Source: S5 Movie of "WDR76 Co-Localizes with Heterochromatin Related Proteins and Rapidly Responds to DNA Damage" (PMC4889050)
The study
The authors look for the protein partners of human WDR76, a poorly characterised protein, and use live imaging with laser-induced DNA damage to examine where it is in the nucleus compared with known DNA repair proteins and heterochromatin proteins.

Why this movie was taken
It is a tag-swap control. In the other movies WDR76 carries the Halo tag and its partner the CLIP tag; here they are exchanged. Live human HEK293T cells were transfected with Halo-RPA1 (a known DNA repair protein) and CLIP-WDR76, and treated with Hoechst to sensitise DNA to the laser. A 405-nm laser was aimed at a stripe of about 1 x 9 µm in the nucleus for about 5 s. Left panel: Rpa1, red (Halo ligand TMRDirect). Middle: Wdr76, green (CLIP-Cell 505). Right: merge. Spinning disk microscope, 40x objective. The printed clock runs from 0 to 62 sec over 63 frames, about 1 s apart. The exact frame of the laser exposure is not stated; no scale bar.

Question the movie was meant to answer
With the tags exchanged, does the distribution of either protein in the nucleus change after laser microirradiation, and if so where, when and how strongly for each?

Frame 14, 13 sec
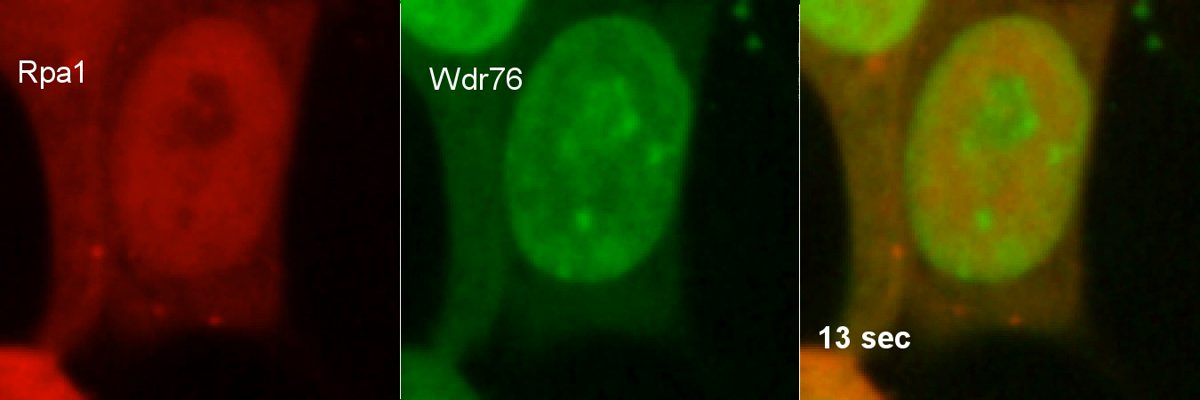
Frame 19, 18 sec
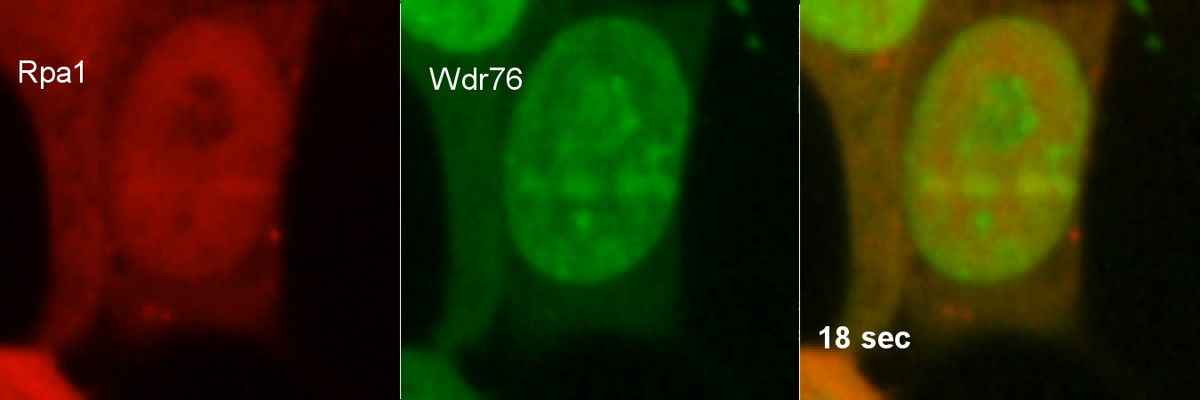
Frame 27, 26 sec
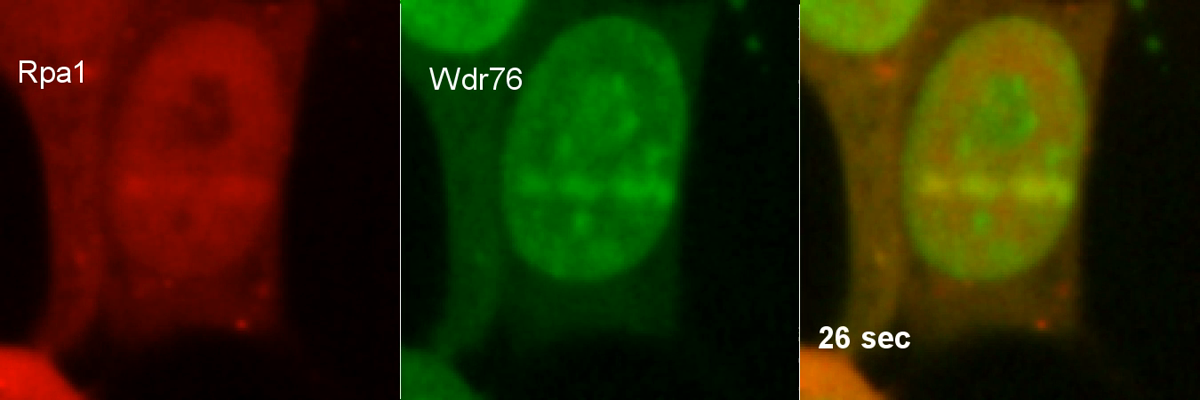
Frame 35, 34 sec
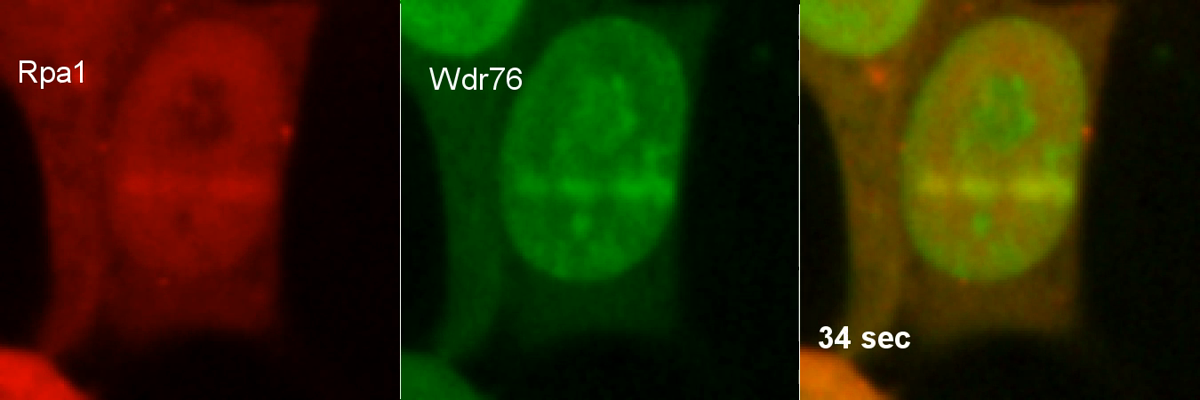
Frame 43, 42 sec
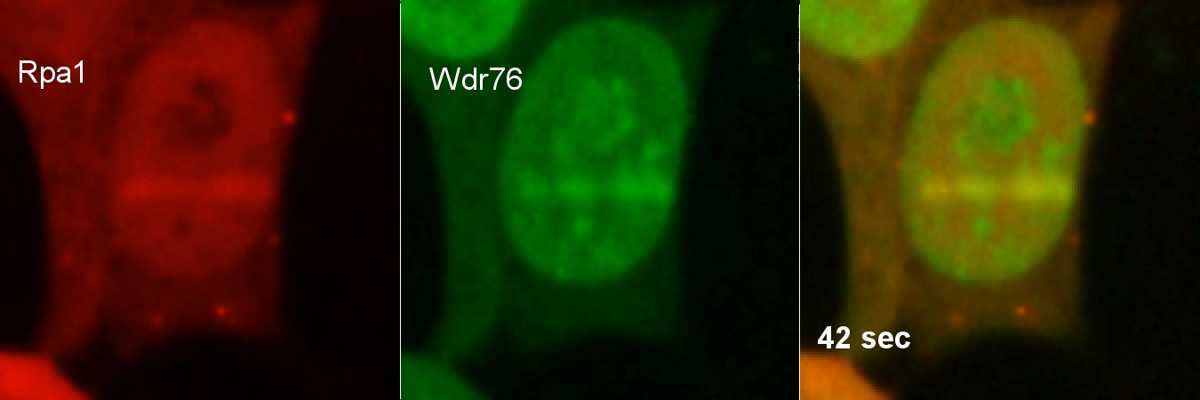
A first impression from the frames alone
Wdr76 gathers on damaged chromatin faster than Rpa1 and peaks earlier. Seen: Wdr76 forms a stripe from about frame 15 and is near its maximum by about frames 30-31. The Rpa1 stripe is convincing only at frames 18-19 and keeps strengthening to about frame 43. Known: RPA binds exposed single-stranded DNA. Inference: Wdr76 probably responds to an earlier signal (PAR, altered chromatin or an early repair factor) and does not need RPA-coated DNA. Seeing this order with the tags exchanged argues against a dye or tag cause. Channel offset and a possible imaging pause make the onset difference less secure than the rate difference.

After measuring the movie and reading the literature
WDR76 outruns RPA1, as the paper already plots
In all three nuclei filmed with both proteins, WDR76 gathered on a laser-damaged stripe faster, more strongly and with an earlier peak than the repair protein RPA1, but the source paper already states and plots this for the tag-swapped cells.

Does WDR76 load onto laser-damaged chromatin ahead of RPA1 when the tags are exchanged? In rate, strength and time of peak it does, in 3 of 3 nuclei that carry both proteins, and the paper says so.

In the S5 nucleus a brief dip marks the laser at frame 14. WDR76 then reaches half its maximum in 5.4 s and 90% in 15.9 s, near 1.43. RPA1 takes 9.1 s and 27.2 s, reaches 1.25 and still rises slightly after frame 43. Following the stripe and comparing it with chromatin beside it gives 2.7 against 7.6 s. Bands off the stripe do not rise; drift, saturation and repeated frames are negligible. In S3, with tags reversed, both nuclei agree: 1.7 and 2.7 s against 11.8 and 15.2 s. All nine stripe thirds give the same order, with long or short windows.

Several measurements limit this. Half-times and the WDR76 peak frame depend on the region and window. A later RPA1 onset is not established: the S5 gap is 1-1.5 s and disappears in one third of the stripe, and in S3 RPA1 is detected no later than WDR76. In pooled Fig 3B Halo-WDR76 starts in a deep dip and overtakes RPA1 only at about 5 s.

The interpretation is partly supported. An early signal fits, but PAR does not: PARP1 inhibitor leaves WDR76 recruitment unchanged while blocking Alc1 (S4 Fig). Independence from RPA-coated DNA is inference. It needs RPA1 depletion, which nobody has done here, and untagged RPA is invisible.

The text reports that in the tag swap WDR76 was again faster and had a higher maximum. S3A shows this very cell; S3B plots the early peak and decline of WDR76 beneath a climbing RPA1. No other paper found compares the pair.

One leftover was tested: does WDR76 leave as RPA1 gathers? It lost 18-41% of its gain in the three nuclei with tagged RPA1, but 0-9% in six of seven nuclei without it and 24% in the seventh. So the decline is not a general property of WDR76. Its link to RPA1 rests on three nuclei in two movies, and S4C shows a mild decline without tagged RPA1. I would not build on it. The finding is real, already reported, and scored low.

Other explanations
1. Dye or tag effect. For: the 405-nm dip differs by label (average Halo-WDR76 to about 0.73, Fig 3B; CLIP-WDR76 to about 0.97, S3B), and WDR76 peaks at 2.2 with Halo but 1.4 with CLIP. Against: same order with tags exchanged. 0.03 as full cause of the order.
2. Channel offset or bleaching. For: channels alternate; onset gap only 1-1.5 s. Against: t50 gap 4-5 s and t80 gap 11-13 s in S5; uniform bleaching cancels in the ratio. 0.03 for the rate, 0.5 for the onset gap.
3. PAR as early signal. For: co-purification with PARP1. Against: inhibitor without effect. 0.1.
4. Same early signal for both, RPA1 limited by ssDNA production, slow exchange or competing untagged RPA. For: near-coincident onsets in S3 and part of S5; in S2 Fig the RPA1 maximum falls from about 1.7 to 1.2 as its expression rises (my reading). Not excluded; 0.35.
5. Normalisation. In pooled Fig 3B Halo-WDR76 starts below RPA1 and crosses it at about 5 s; read by eye, RPA1 is not later to half of its own 40-s value. 0.1 as a full explanation.

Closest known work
PMC4889050 (source, opened): same cell, same comparison, same result, plus PARP inhibition; nothing in the reader's observation is left as new. Only the untested idea that WDR76 does not need RPA-coated DNA is not in it. PMC8381207 (review, opened): restates immediate WDR76 recruitment to laser damage and interactions with Ku, DNA-PK, PARP1, histones and CCT; no kinetics against RPA1. PMC4756852 (opened, searched for RPA, no match; abstract): recruitment depends on laser conditions and PARP. Abstract openings only, not opened: PMC4389229 (Cmr1/WDR76 in stress bodies), PMC6284507 (dual-channel method for comparing two proteins at laser damage).

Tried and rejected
First nuclear mask took in neighbouring cells; replaced in a check, same order. Suspected that the S3 fall of WDR76 came from a drifting stripe; a tracked measure kept it. Claimed generality of that fall: rejected, 6 of 10 nuclei lose 9% or less. S4 rows in a check missed the stripes and its S2 upper search stopped at the edge; those values are discarded and replaced by a check. Secure RPA1 onset lag: rejected. PAR trigger: rejected on S4 Fig. Duplicate frames, saturation, rigid drift: not important. Searches gave no other direct WDR76-RPA1 comparison at laser damage.

